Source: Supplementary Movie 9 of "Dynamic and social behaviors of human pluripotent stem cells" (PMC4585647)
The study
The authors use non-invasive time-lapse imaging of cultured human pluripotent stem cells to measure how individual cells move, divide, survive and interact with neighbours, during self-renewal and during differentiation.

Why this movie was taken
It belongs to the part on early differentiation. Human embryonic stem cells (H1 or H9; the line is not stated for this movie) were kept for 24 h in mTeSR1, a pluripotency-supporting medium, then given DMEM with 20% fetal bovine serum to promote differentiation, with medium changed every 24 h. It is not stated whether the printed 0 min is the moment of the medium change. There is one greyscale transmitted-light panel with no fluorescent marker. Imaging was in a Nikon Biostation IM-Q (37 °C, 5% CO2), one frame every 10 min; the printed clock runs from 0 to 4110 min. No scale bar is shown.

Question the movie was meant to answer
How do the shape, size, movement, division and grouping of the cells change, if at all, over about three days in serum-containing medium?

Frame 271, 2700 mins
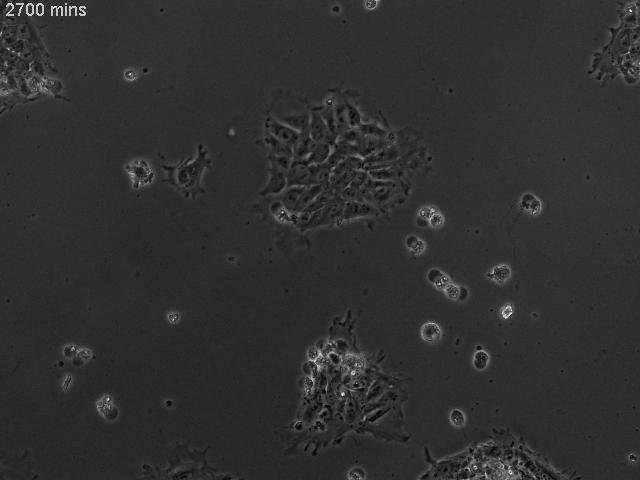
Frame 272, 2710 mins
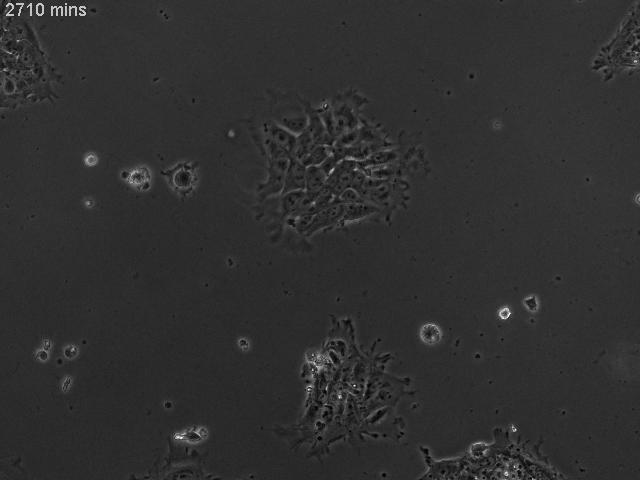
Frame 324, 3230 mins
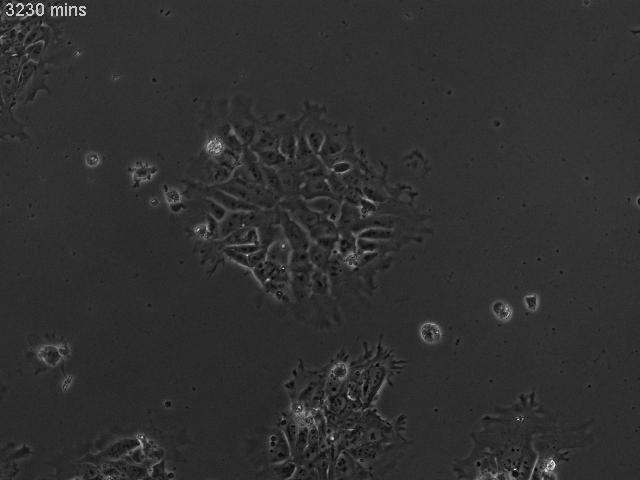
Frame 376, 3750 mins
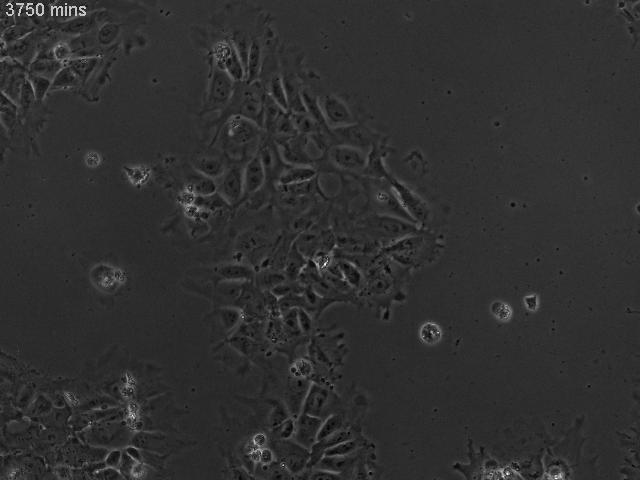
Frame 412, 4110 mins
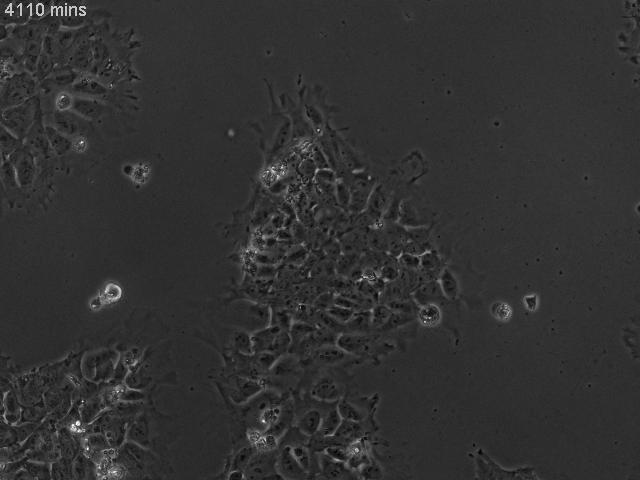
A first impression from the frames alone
A group static for about a day becomes mobile and crosses toward the central sheet. Seen: knobbly bodies left by the 1330 min collapse remain near one site for over 24 h, with a local shift at the 2710 min exchange. By 3170-3230 min one body is broader and irregular, and from 3280 to 3520 min the granular group moves steadily toward the central sheet. It later spreads, then collapses into bright bodies by 4050-4110 min. Inference: either quiescent rounded cells regained adhesion after many hours, or a flat cell entering from the left edge collected them; a faint object is visible at that edge at 3050 min. Delayed recovery would mean that prolonged rounding is not a safe marker of death.

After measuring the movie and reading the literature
A crawling cell carries off two still bodies
Two rounded, motionless bodies that seem to become mobile again after most of a day are in fact picked up and dragged by one living flat cell that crawls in from the edge of the picture.

The question was whether rounded bodies left after the 1330 min collapse come back to life most of a day later. In this group they do not: one living cell arrives and takes both. What cannot be tested here is whether the bodies are dead, and whether they ride on the cell or partly inside it; there is no marker and no depth.

The bodies derive from a knobbly cell that blebs and fragments until about frame 200. From frame 205 they are still, apart from the medium change at frame 272, which jostles them. True stillness is about 18 h, not over 24 h.

The refuting event is plain frame by frame. By frames 297-300 a flat, nucleated cell is at the left edge. It is wholly inside the field at frame 310. Its leading edge moves small debris at 312-313, reaches the left body at 314-316 and takes the right body at 320-322. The left body is not displaced through frame 313. The right body, about 26 px farther along, is not displaced through 317, shifts up to 1 px at 318-320 and 4-6 px from 321. A needle of debris nearby stays within 1 px. Motion follows the order of contact, which neither spontaneous recovery nor flow predicts. Afterwards the group is one smooth cell with granular pieces beside it, still distinguishable at frame 412.

Of five still bodies or pairs followed that later moved, four moved at visible contact: these two, a round body at (429,341) at frames 407-410 and one in Movie 8 at frame 578 after about 50 h in place. The fifth, a pair near the central sheet, shifts at frames 301-303 before contact can be resolved. These were hand-picked, so no general rule is claimed. Other knobbly bodies in the field are active, so that shape is not itself a sign of death.

The carrier rounds up brightly at frame 404 and has not divided 80 min later; death, detachment and delayed mitosis remain open. Carrying by a lone cell was seen once, and in none of three other movies.

The source paper uses this movie for cell area and cell cycle length and does not describe the event. Non-immune cells taking up dead neighbours is established; the nearest paper opened is PMC6695441, with fibroblasts and blastocyst cells also documented. The lesson is a caution: in sparse label-free movies, look for a thin, low-contrast carrier before claiming recovery. This event gives no evidence that prolonged rounding is reversible.

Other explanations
(a) Quiescent rounded cells regain adhesion unaided: predicts spreading or motion before contact; 0 of 2 bodies do so. About 1%. The unresolved pair and the active knobbly bodies nearby mean the movie cannot rule out recovery elsewhere.
(b) Contact revives a remnant: only one smooth nucleated cell is ever seen. About 1%.
(c) Drift, flow or stage jump: needle at most 1 px, blank window flat, exchange is at 2710 min. Under 1%.
(d) Engulfment instead of surface carrying: pieces look external in many frames but lie over the cell in some. About 25%, within the main explanation.
(e) Final rounding: mitosis, death or detachment of the carrier; movie ends too early.

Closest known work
Nearest: PMC6695441 (passages read): all 21 cell lines tested, including fibroblasts, take up dead cells of their own kind. Same: non-immune cells handle dead neighbours. Differs: stained internalisation, no hESC-derived cell, no hours-long carrying.
PMC6796833 (passages read): live NIH3T3 fibroblasts engulf dying peers within a 4 h co-culture.
PMC8085119 (passages read): blastocyst cells engulf apoptotic neighbours in mouse; closest developmental stage, in the embryo.
PMC5655817 (passages read): anastasis, recovery after shrinkage and blebbing; the first reader's idea, already in print, not seen here.
PMC11390485 (not opened; search abstract only): hair follicle stem cells clear corpses.
Left as new: only that one early-differentiating hESC-culture cell dragged two remnants for about 14 h before rounding; a single anecdote.

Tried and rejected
Automatic tracking of the carrier failed after about frame 310; later positions are by eye. Delayed recovery was tested by tracking bodies before contact and rejected for this group. Flow or drift was tested with needle debris and a blank window and rejected. A first template for the round body at (429,341) was off-centre and was repeated. A universal rule that still bodies move only on contact was checked on a further pair and dropped, because contact there is not resolved. Using knobbly shape as a sign of death was dropped. Movie 7 was too crowded.

